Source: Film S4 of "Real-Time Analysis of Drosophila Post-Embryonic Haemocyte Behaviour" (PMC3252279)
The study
The authors take circulating haemocytes (blood cells) out of Drosophila larvae and white pre-pupae, let them spread on coated glass for about an hour, and film their shape, membrane activity and movement ex vivo.

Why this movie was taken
It belongs to a comparison of white pre-pupal haemocytes lacking a Rho-family GTPase (Cdc42, Rac1 or Rac2) with heterozygous controls. According to the caption, the cells carry the loss-of-function allele Cdc42[2] and lie on 0.2% gelatine. Single panel, phase contrast, 63x objective, no fluorescent marker; grey levels reflect optical density and thickness, with bright halos. One frame every 15 s (77 frames, about 19 min); no clock or scale bar is visible in the frames shown. Unsure: the file number matches Film S4, but the caption mentions a cropped single cell while the frames show a wider field with several objects, so a mix-up with Film S3 (w1118 haemocytes with decaying gut tissue added) cannot be excluded.

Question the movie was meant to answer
How do haemocytes without normal Cdc42 function change shape and position over time?

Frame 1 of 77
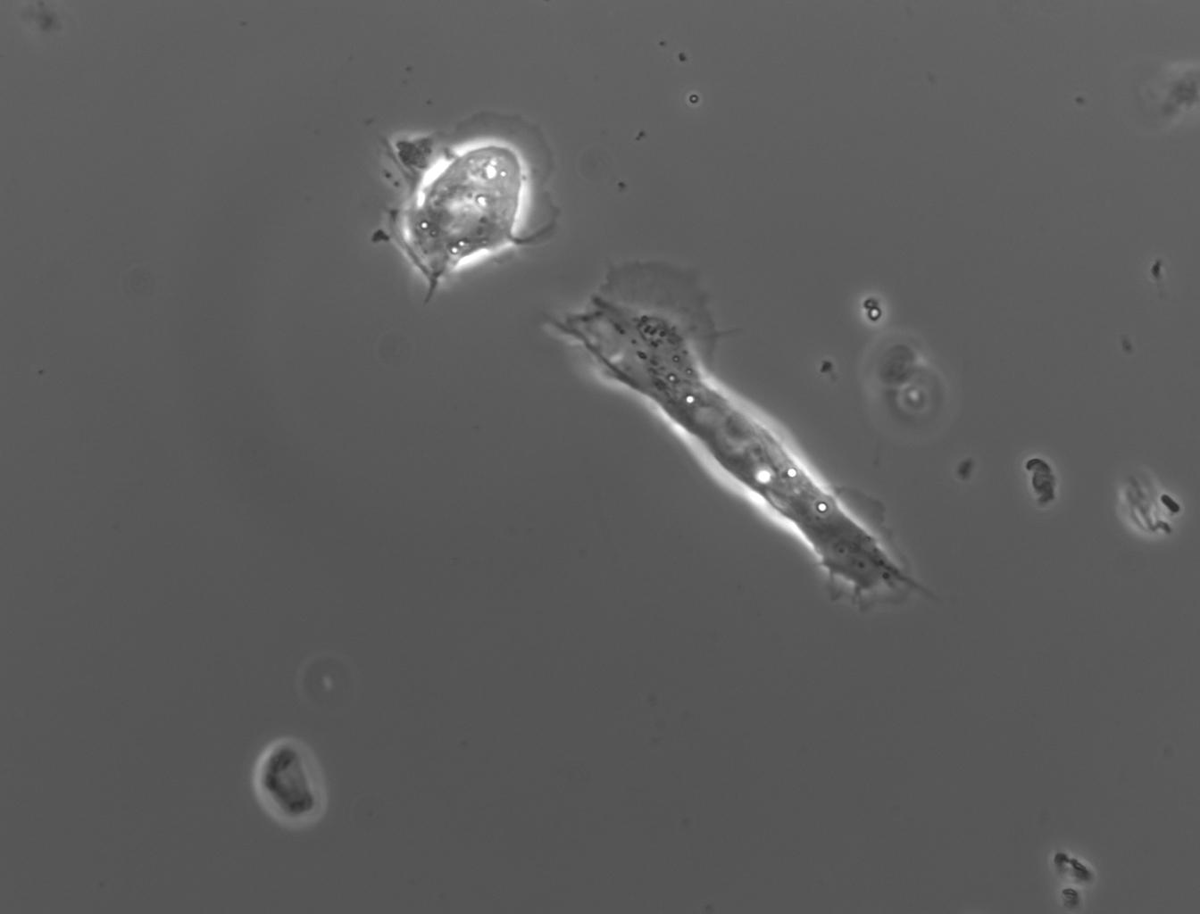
These are white pre-pupal blood cells, probably plasmatocytes, the macrophages of the fly. Around this stage the hormone ecdysone switches them from sessile to ruffling and crawling, and that switch is reported to fail in Cdc42 and Rac mutants, more strongly for Rac [PMC3863427]. In migrating cells generally, Rac drives branched actin growth through Scar/WAVE and Arp2/3 to push out thin lamellipodia, integrins grip the substrate, and myosin II pulls the rear in. Cdc42 helps choose a single front and contributes to filopodia. The separate Film S3 shows quite different cells, tracked onto a bright tissue mass, so this is very probably the Cdc42[2] film. The test is whether a cell can still protrude but fails to coordinate its ends.

At the start, the larger haemocyte is stretched into a long, thick cord with active-looking edges at both ends, unlike the compact, rounded w1118 cells of Films S1 and S2. Toward its neighbour it spreads a broad, thin fan beside stiff spikes; the opposite end carries short spikes, a tapering process and a small lamella on its flank. It therefore has no obvious single front, and its spikes mean that loss of Cdc42 has not abolished thin protrusions. Dark granules and refractile vesicles fill the cytoplasm, probably endocytic compartments or lipid. The neighbour keeps a compact, tall body, shown by its strong halo, with a thin lamella on one side and taut spikes, possibly retraction fibres, on the other. One frame cannot show whether either cell is advancing.

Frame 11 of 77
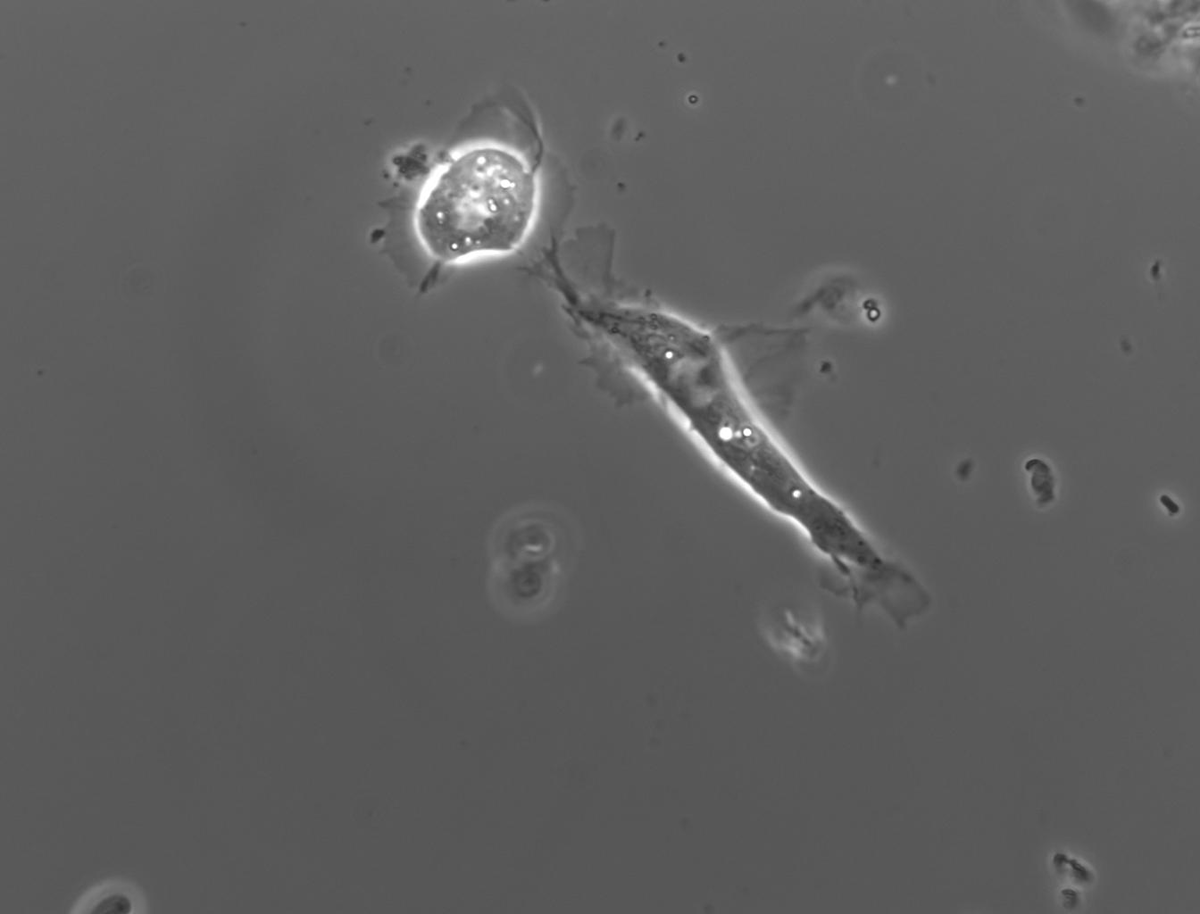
The elongated haemocyte rebuilds its margin within about two and a half minutes without settling on one front. The fan facing its neighbour collapses within 30-45 s into a dark, ruffled edge, probably because actin assembly or adhesion fails there. Spikes and new sheets then emerge, widen and separate, leaving a narrow process near the neighbour's margin and lamellae on both flanks. The opposite end also turns from spiky to fan-like, so both ends are protruding. This fits weak polarity, but w1118 haemocytes in Films S1 and S2 also protrude on several sides and fold sheets within a few frames, so unstable protrusion alone does not mark a Cdc42 defect.

The refractile vesicles shift toward the neighbour, the one in the neck by about a seventh of the cell's length, while the far end holds its ground. Cytoplasm is therefore moving that way, perhaps driven by contractile flow, without clear whole-cell translocation.

The neighbour stays in place, its body rounding as lamella appears around more of its edge and a stiff spike or membrane fold swings along the margin. Whether the two cells touch is unresolved, so contact-dependent signalling cannot be inferred.

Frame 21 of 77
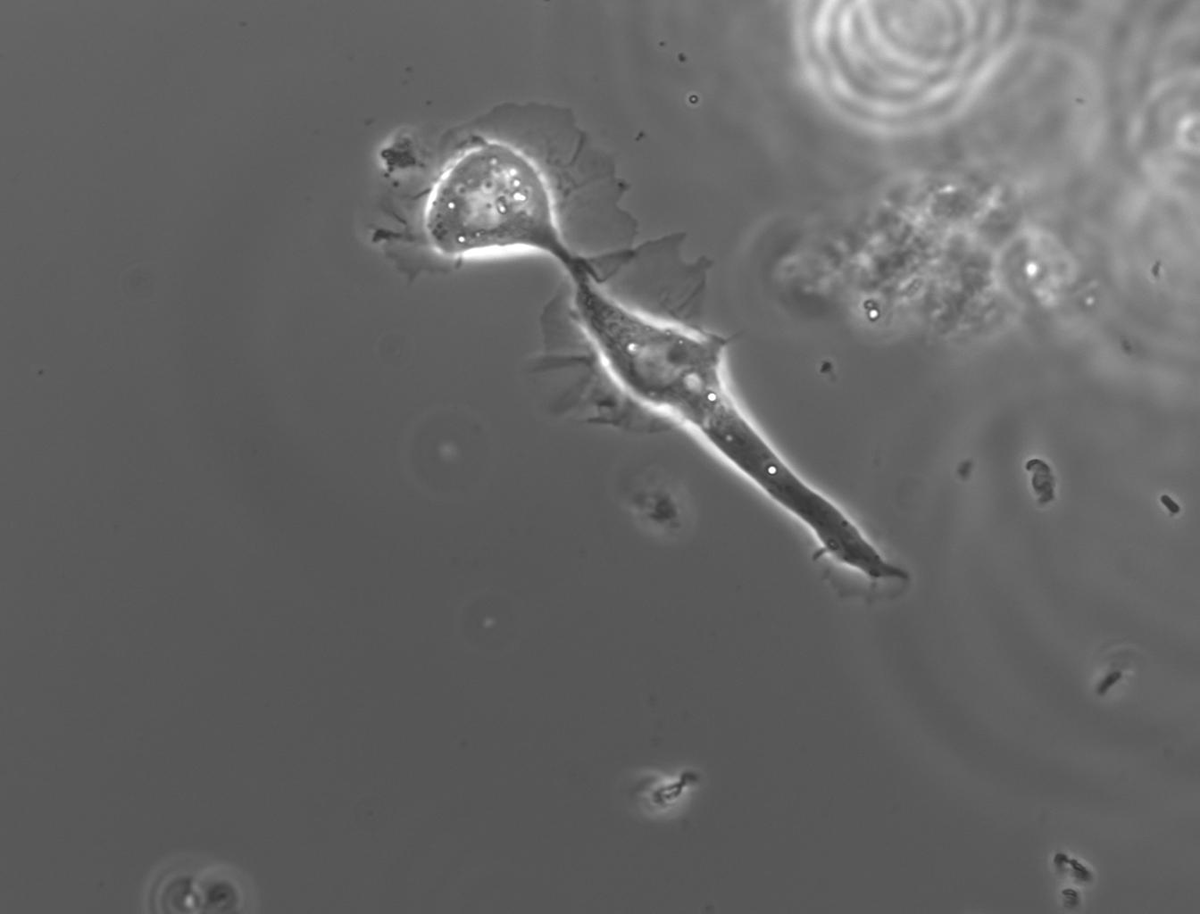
The two haemocytes are now mechanically linked. The narrow process of the elongated cell reaches its neighbour within about 45 s and persists as a dark strand, while the neighbour's round body is drawn into a teardrop pointing along it. This suggests tension across an adhesive contact, though phase contrast cannot exclude overlap or a cytoplasmic bridge. In embryonic haemocytes, colliding cells do form a transient adhesion and an actin fibre that builds tension between them [PMC4398973].

The elongated cell also becomes more asymmetric. Its far fan collapses, briefly regrows, then shrinks to a thin tip that pulls back only slightly. Vesicles keep moving toward the neighbour, the body thickens there, and lamellae widen on both flanks after an earlier flank sheet folds away. Actomyosin contraction is probably driving cytoplasm forward while adhesions hold the rear, so polarity is strengthening, although protrusion still splits around the contact. The neighbour extends a broad lamella with little net movement.

A granular mass drifts in out of focus. It may be tissue debris carried over from the dissection, and could disturb the flow around the cells or attract them.

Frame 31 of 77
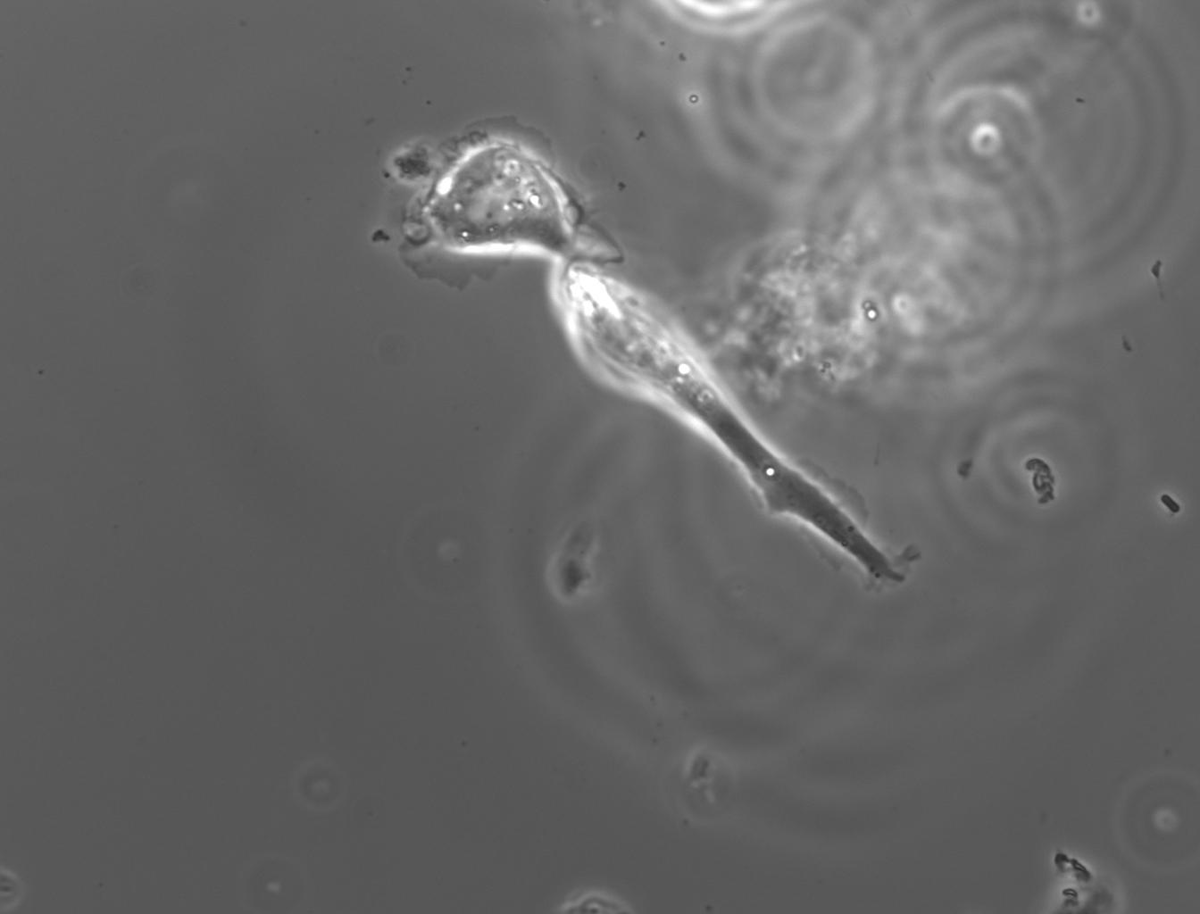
The elongated haemocyte piles its body up against the neighbour while losing its sheets there. The two flank sheets shrink to spikes within about a minute and then vanish. Over the next minute or so, the dark strand is swallowed as a tall mass with a strong halo moves up to the neighbour's pointed corner, so the cells are still abutting. Adhesions near the contact have probably released, and cortical tension gathers the cytoplasm. Vesicles in that body still shift toward the contact, but one in the stalk stays nearly put. The far end holds its place and regrows thin lamellae along its sides, so protrusion is returning to the old rear.

The neighbour's broad lamella folds back about half a minute after the other cell's sheets begin to go. A small flap then opens at the contact corner and a thin sheet on the side away from its lost lamella. The collapse starts a little over two minutes after the process arrived. In embryonic haemocytes, contact inhibition also brings lamellar retraction roughly two minutes after contact, but in both cells at once [PMC4398973]. The resemblance is therefore partial, and the granular mass drifting toward the flank, or fluid movement, could also contribute. The impression of strengthening polarity was premature, because the leading sheets did not last.

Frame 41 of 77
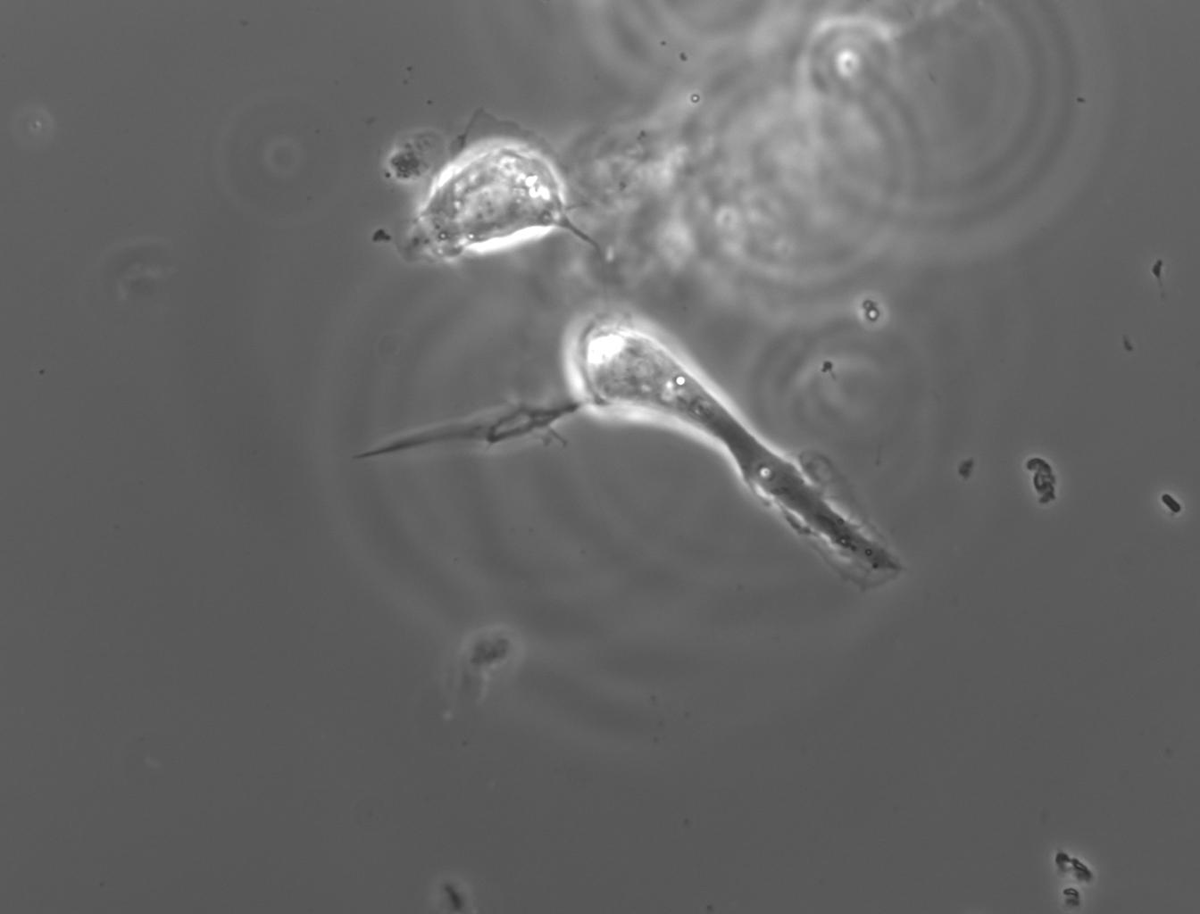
The two haemocytes come apart, and the elongated one opens a third protrusion site. Its tall end pulls back from the neighbour over about a minute, leaving a clear gap, and keeps creeping back, probably because cortical tension exceeds the remaining grip. The neighbour keeps a thin spike pointing across the gap, perhaps a retraction fibre from the lost link, while its lamella shrinks and its body becomes more domed.

About 45 s in, paired strands emerge from the elongated cell's retracting end. Their tips advance steadily sideways and they sharpen into a long, tapering, forked process, which probably started above the glass and settled onto it. This suggests actin-driven growth, although drifting debris shows fluid flow that may help extend or swing it. The far end stays anchored with ruffling lamellae on both flanks, and the stalk vesicle barely moves.

Separation followed by redirected protrusion strengthens the resemblance to contact inhibition, but the granular mass now drifting near the neighbour remains a confounder. Competing protrusions still fit weak polarity, though w1118 cells in the companion films also protrude at several sites.

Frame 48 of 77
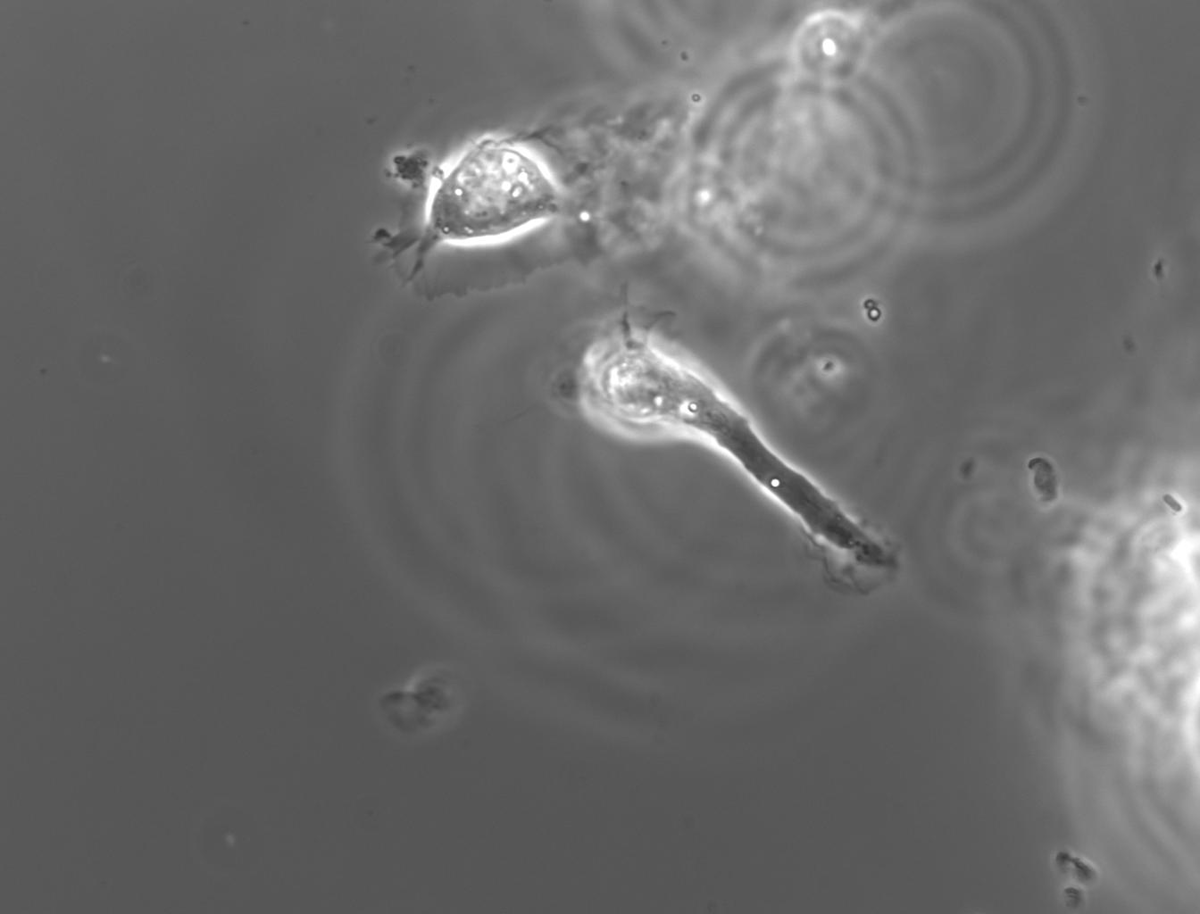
The elongated haemocyte abandons its third protrusion: the long process loses its sharp outer half within about 15-30 s and shrinks to a blurred stub. Faint strands at its former position suggest that it peeled off the glass, so it was probably only weakly anchored. New spikes then appear on the same tall end, some pointing back toward the neighbour.

The far end keeps its grip while lamella spreads on one flank, wraps around both sides of the tip, then curls back into a small ruffled remnant. Actin assembly therefore still works there, but the sheet probably lacks lasting adhesions. The stalk smooths, and its vesicle, which had crept toward the neighbour while the cells were linked, turns round and starts toward the far tip as the tall end keeps drawing in. The direction of cytoplasmic movement has reversed, probably because tension is no longer held by the neighbour.

The neighbour's gap-spanning spike is first drawn into a fine thread that reaches the elongated cell, then blurs and breaks within about 45 s. This is the last trace of the link and fits a retraction fibre. The neighbour lifts its old lamella, then rapidly spreads a new sheet toward the elongated cell. This renewed facing protrusion weakens my earlier case for contact inhibition. A second granular mass arriving beyond the far end adds a possible flow disturbance.

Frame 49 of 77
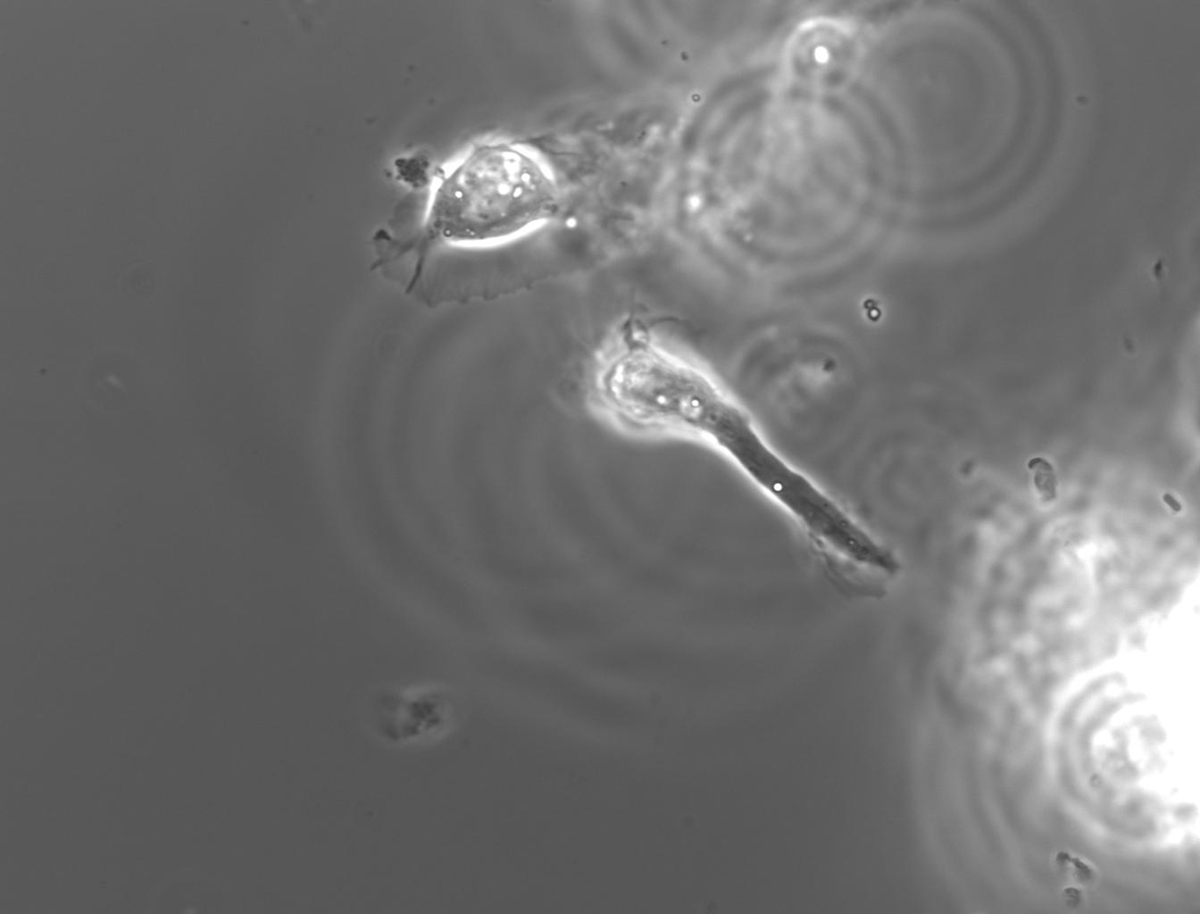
Over these 15 s the elongated haemocyte continues to draw in its tall end while its far end stays attached. The blurred stub of the abandoned process fades further, and the rounded margin and its vesicles edge toward the stalk, as the stalk vesicle also does very slightly. This is probably cortical contraction pulling against the anchored far tip, though so small a shift is not migration. The spikes facing the neighbour shorten into a thicker knob, so they have not become a new front. At the far end, the small ruffled lamella flattens and reshapes along one flank while the tip barely moves.

The neighbour keeps its new sheet spread, with a scalloped edge and stiff spikes, so that protrusion is holding for now.

The second granular mass comes closer to the far tip, but without visible contact or an obvious response; drift probably carries it, so attraction cannot be inferred.

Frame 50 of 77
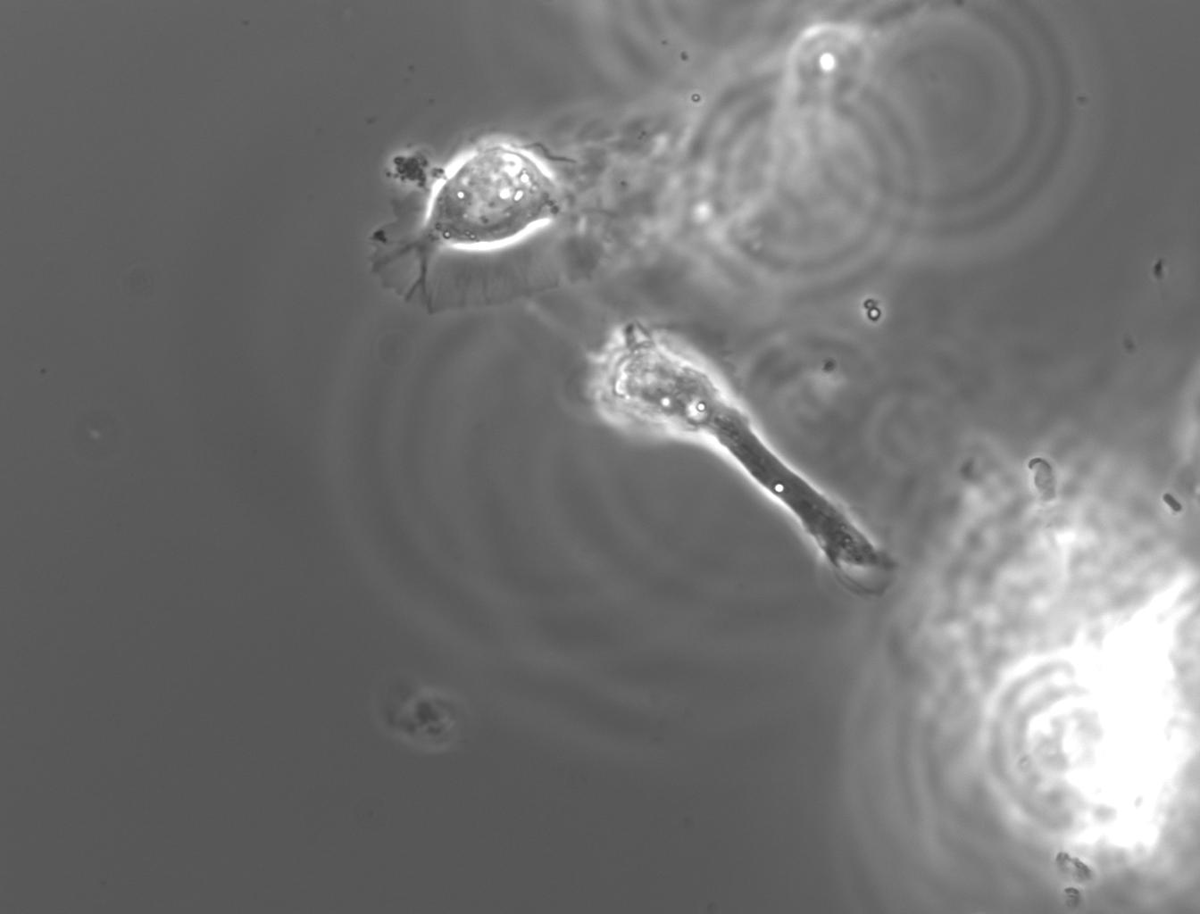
The elongated haemocyte folds its far-end lamella while its attached tip holds position. Within 15 s the ruffled sheet along the flank draws into a compact, curved flap with a bright pocket beside the tip, and the granule-bearing cytoplasm next to it broadens slightly. Actin assembly probably continues in a sheet that is poorly anchored, so its edge curls up instead of advancing; a macropinocytic cup could look similar, but no closure or vesicle is visible.

At the tall end, vesicles creep a little further toward the stalk and the margin becomes rougher, with short projections, while the stalk vesicle barely moves. Contraction therefore still shifts cytoplasm internally without clear translocation.

The neighbour extends its sheet slightly, and radial ribs, probably actin bundles or tension folds, now show in it. A faint line crosses toward the elongated cell, too indistinct to call renewed contact.

The second granular mass drifts closer to the far tip, so flow could contribute to the folding.

